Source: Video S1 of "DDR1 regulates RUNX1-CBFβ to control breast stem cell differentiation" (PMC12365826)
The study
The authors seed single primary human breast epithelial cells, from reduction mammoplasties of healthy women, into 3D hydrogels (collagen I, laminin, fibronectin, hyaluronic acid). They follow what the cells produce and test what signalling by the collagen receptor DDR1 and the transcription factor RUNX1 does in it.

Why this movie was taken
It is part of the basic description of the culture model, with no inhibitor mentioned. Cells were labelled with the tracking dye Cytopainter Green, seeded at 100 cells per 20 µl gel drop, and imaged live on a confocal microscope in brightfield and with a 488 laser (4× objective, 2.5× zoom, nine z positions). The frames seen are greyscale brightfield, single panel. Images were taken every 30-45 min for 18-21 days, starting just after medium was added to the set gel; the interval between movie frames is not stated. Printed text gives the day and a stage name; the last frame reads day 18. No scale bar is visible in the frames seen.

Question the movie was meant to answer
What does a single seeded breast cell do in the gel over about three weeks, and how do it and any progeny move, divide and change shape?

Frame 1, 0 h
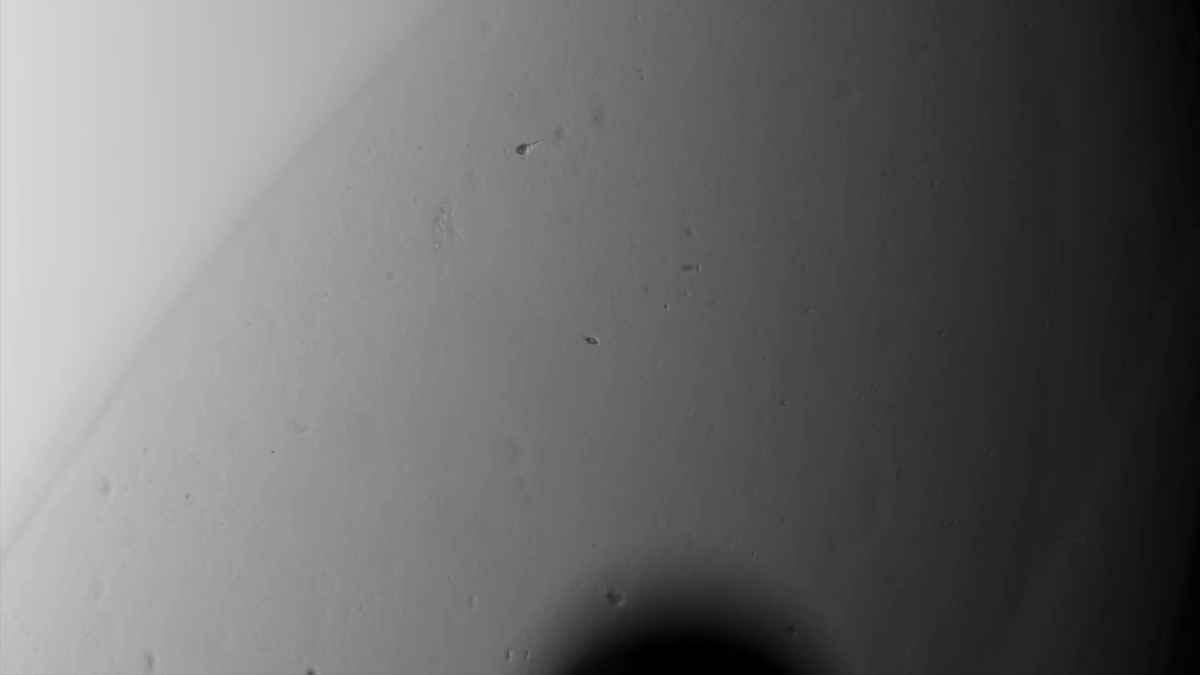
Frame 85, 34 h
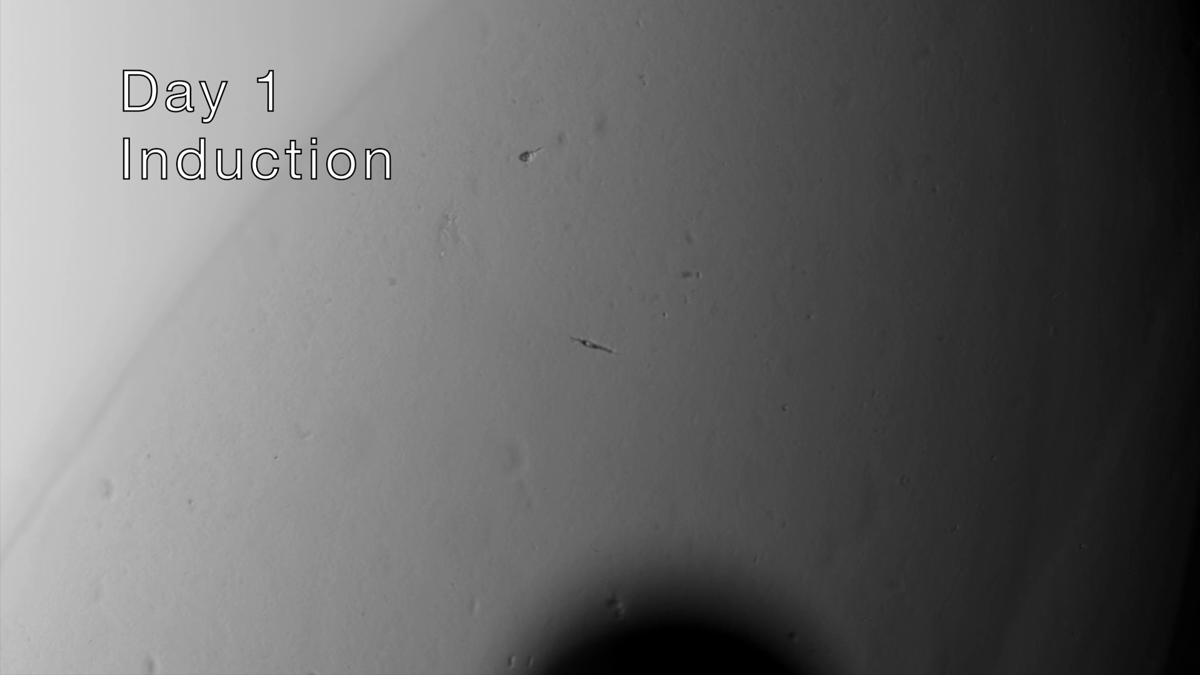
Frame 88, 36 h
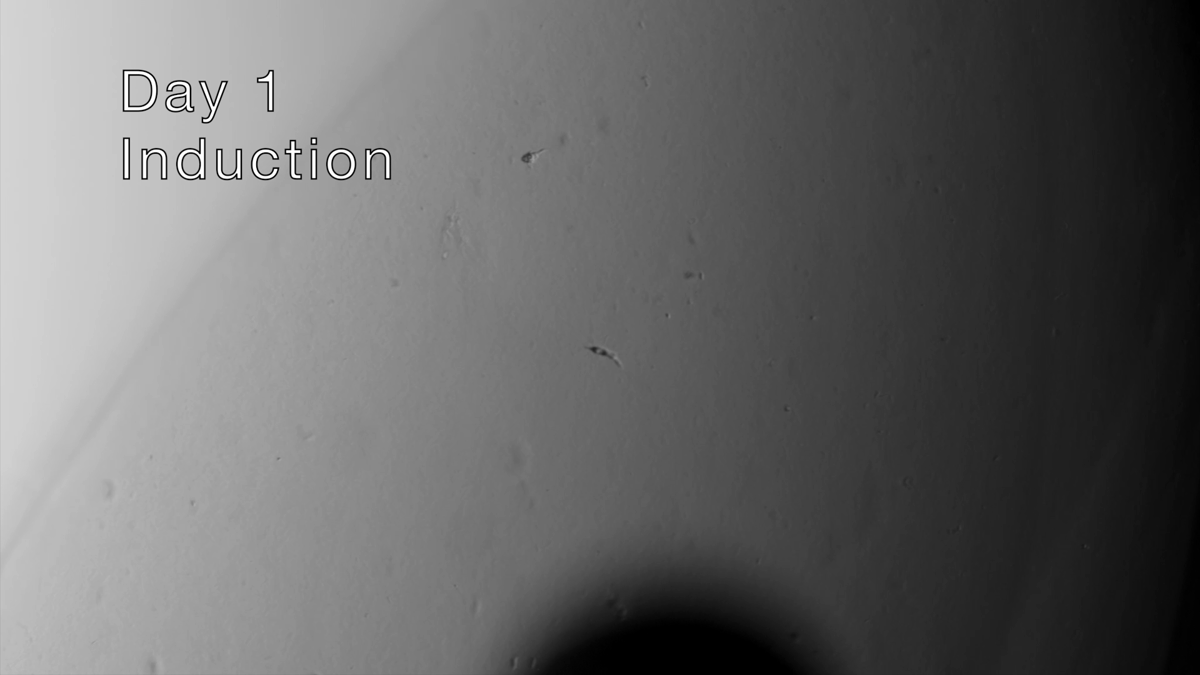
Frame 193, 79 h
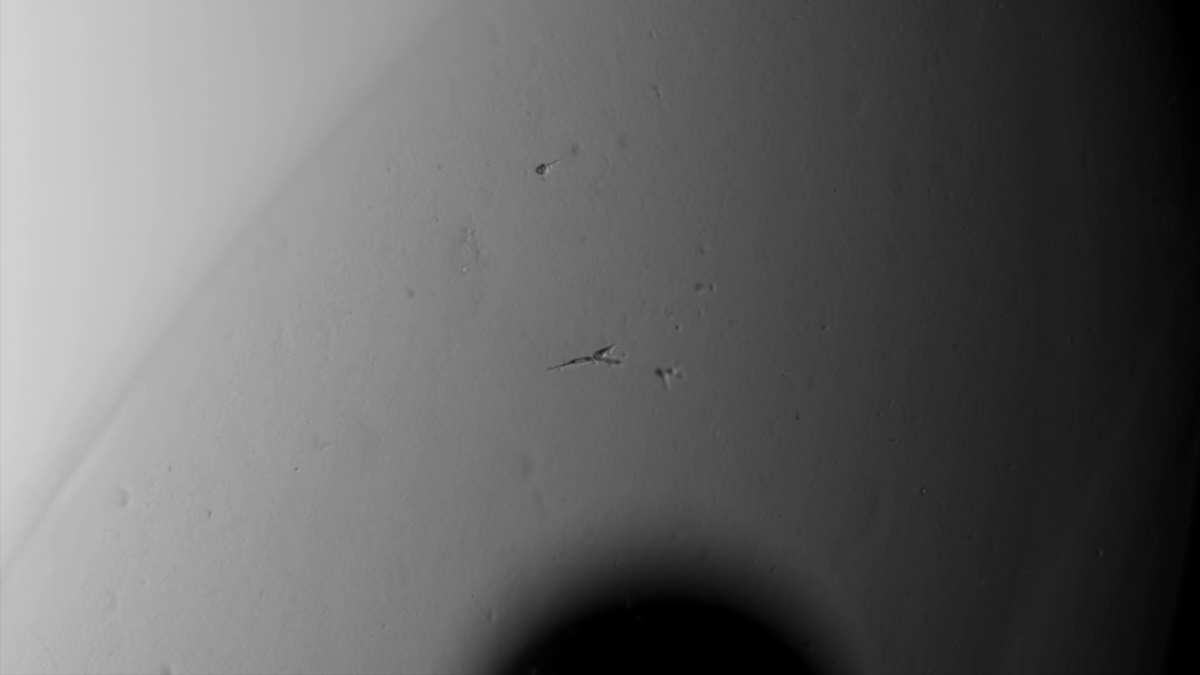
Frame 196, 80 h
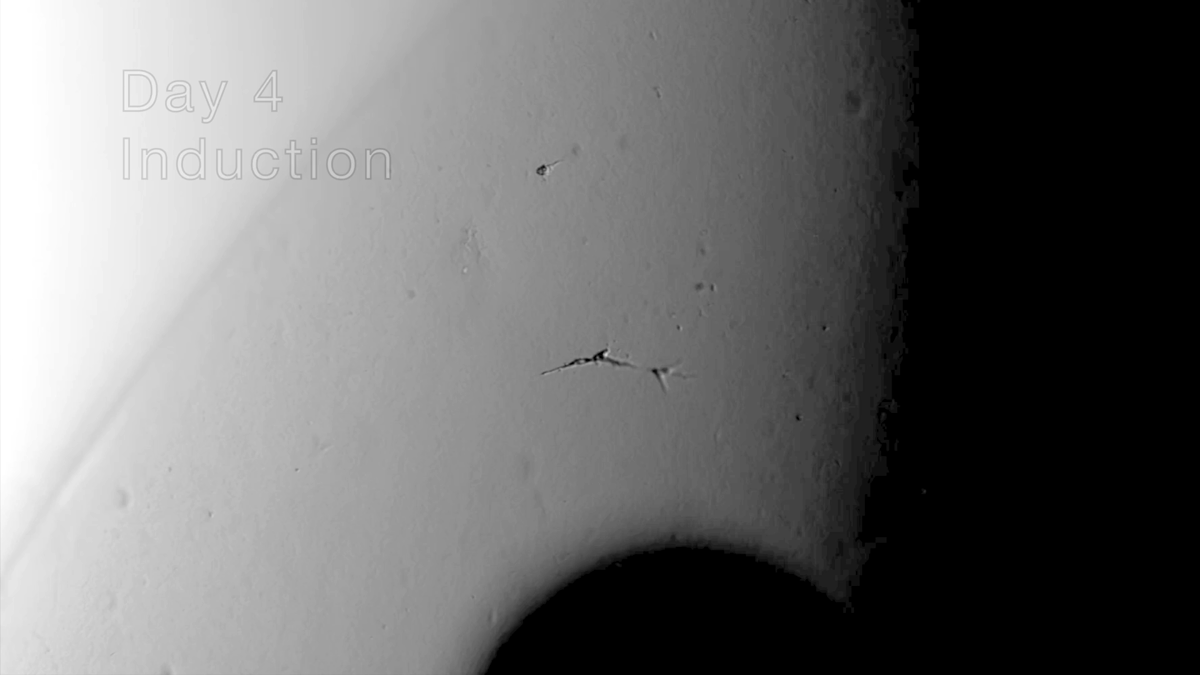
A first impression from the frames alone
A non-growing body behaves as a tracer and is drawn most of the way to the node. The tailed body never grows or changes form. By eye on the contact sheets, its distance to the founder or node hardly changes up to 134 h. It is clearly shorter after the day 6-7 break and at 185 h. What seems to be the same body keeps approaching through 222-248 h and lies almost against the blunt prong by about 270-284 h, at roughly a third of the starting distance. The earlier notes treat this body only as inactive. If its identity holds, it records large, long-lasting matrix transport that begins once the colony has several cells and is strongest while the arms lengthen. Extension and inward pulling would then be simultaneous, not successive phases. Inference: collective traction plastically compacts collagen. The printed text hides the body near 191-209 h and the field breaks at 137 h, so the track is not continuous.

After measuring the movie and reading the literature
One breast organoid reels in nearby gel
In one movie of one breast organoid grown from a single cell, a non-growing speck in the gel was carried about two thirds of the way to the organoid's centre, together with the surrounding gel, while one of the organoid's two long arms kept extending.

What cannot be tested comes first. The paper has no second movie, no inhibitor or cell-free control for this one, and no raw z-stack here. Cause and plasticity stay inferred, and everything below is one body and one colony.

The non-growing tailed body above the founder cell is drawn in. I followed it through the overlaid text and both remounts. Its distance from the colony's node is 202 px at 0 h, 191 px at 133 h, 166 px at 172 h, 80 px at 268 h and 70 px at 285 h, 35% of the start. It then stops approaching.

Does the gel move, or only the body? At 218-268 h, 32 of 32 tracked specks moved in the body's direction; at 137-164 h 56 of 57 did. The match is not exact: the body slightly outpaced its neighbours in two windows, and it lies at another focus. Gel within 250 px contracted by about 36% in projected area at 172-269 h, while two distant regions dilated by 2% and 10%. At 0-33 h there was almost no convergence. Uniform shrinkage and drift are therefore poor explanations. Late motion is less local: at 235-269 h lower-left gel 423 px away still approached by 42 px. The margin also bends into a cleft from about 219 h, so curling of the lifted gel probably contributes.

Other parts of the claim weaken. The step at the day 6-7 break cannot be credited to traction, because only 7 of 40 specks registered across it. The onset is not sharp: near gel had already contracted by about 8% by 136 h. Extension and pulling overlap at 172-269 h, but in 1 of 2 long arms; the left arm lost reach after about 196-226 h, and at 138-172 h the right arm grew with almost no approach.

Colony traction on a floating gel is the best explanation; Methods state that gels were lifted off the well. The passages I read and Figure 1 do not report it. The biology is published: Buchmann and colleagues tracked beads pulled towards elongating branches of human mammary organoids, with drug, ablation and rheology tests, and Linnemann and colleagues showed whole-gel contraction.

One lead remains. Gel above the node, towards the free edge, moved most (64-74 px, n=3 and 7), whereas published deformation is strongest ahead of tips. Yet left and right gel moved equally until 235 h, so this is weak.

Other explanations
1. Whole-gel shrinkage, or a scale change at the break. Against: over 137-269 h far-right gel (r0 419-543, n=41) approached only 11-14 px (about 3%), distant regions dilate, and most approach lies within one unbroken segment. Under 5% as the main cause; may explain some or all of the 191 to 170 px step.
2. Stage drift. Excluded by distances between objects and local strain. Under 2%.
3. Curling or folding of the lifted gel seen in projection. For: body and arms change focus at about 201-269 h, the margin forms a cleft, and lower-left gel far from the colony moved 34-42 px towards it at 235-269 h. Against as sole cause: convergence is centred near the colony and starts earlier, at 172-235 h, on several sides. About 50% as a contributor, 10% as the sole cause. Colony traction may itself fold the gel.
4. The body is alive and migrates, or is grabbed by the prong. For: it slightly outpaced the tracked specks in two windows. Against: same direction as its neighbours long before contact. About 5% before 260 h; attachment after 270 h is possible.
5. The late body is a different object. About 5%.
6. Another colony outside the frame pulls the margin. Not excluded; about 5%.

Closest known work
Nearest: PMC8115695 (Buchmann 2021; opened, passages read). Same: single primary human mammary cells in floating collagen I; tracer beads pulled long distances towards branches as these elongate; steady cumulative inward displacement; small early clusters already deform the matrix; ROCK inhibition, Cytochalasin D, laser cuts and rheology support tension and plasticity; macroscopic gel shrinkage. Different: they report the strongest deformation in front of branch tips and none at the sides. What is left as new here is only a possible difference in direction (see novel case).
PMC4582177 (Linnemann 2015; opened, passages): branched basal-derived structures contract floating gels after about day 12, to about half size; whole-gel size only.
PMC3972096 (opened, passages): MCF10A cells reorganise collagen fibres within 12 h; no multi-day transport found in those passages.
PMC8664951 (same group's earlier gel model; opened, keyword search): only a mention of myoepithelial contraction in the passages returned.
PMC8550756, PMC10903482, PMC7612859, PMC12806548: search results only, not opened.

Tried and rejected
Affine registration across the 333/335 break: 7 of 40 inliers, inconclusive; the same method gave 48 of 70 within one segment. A radial-speed fit with one global drift dropped many edge-side specks as outliers; replaced by sector statistics and local strain. A check timed out and was redone in a check. Correlation tracking of the blurred body at 218-268 h ends about 16 px short in y of the by-eye position. The left sector at r0 311 is scattered (n=6, IQR -23 to 75 px) and is not used. The gel cleft was not measured. Plasticity and cause could not be tested.

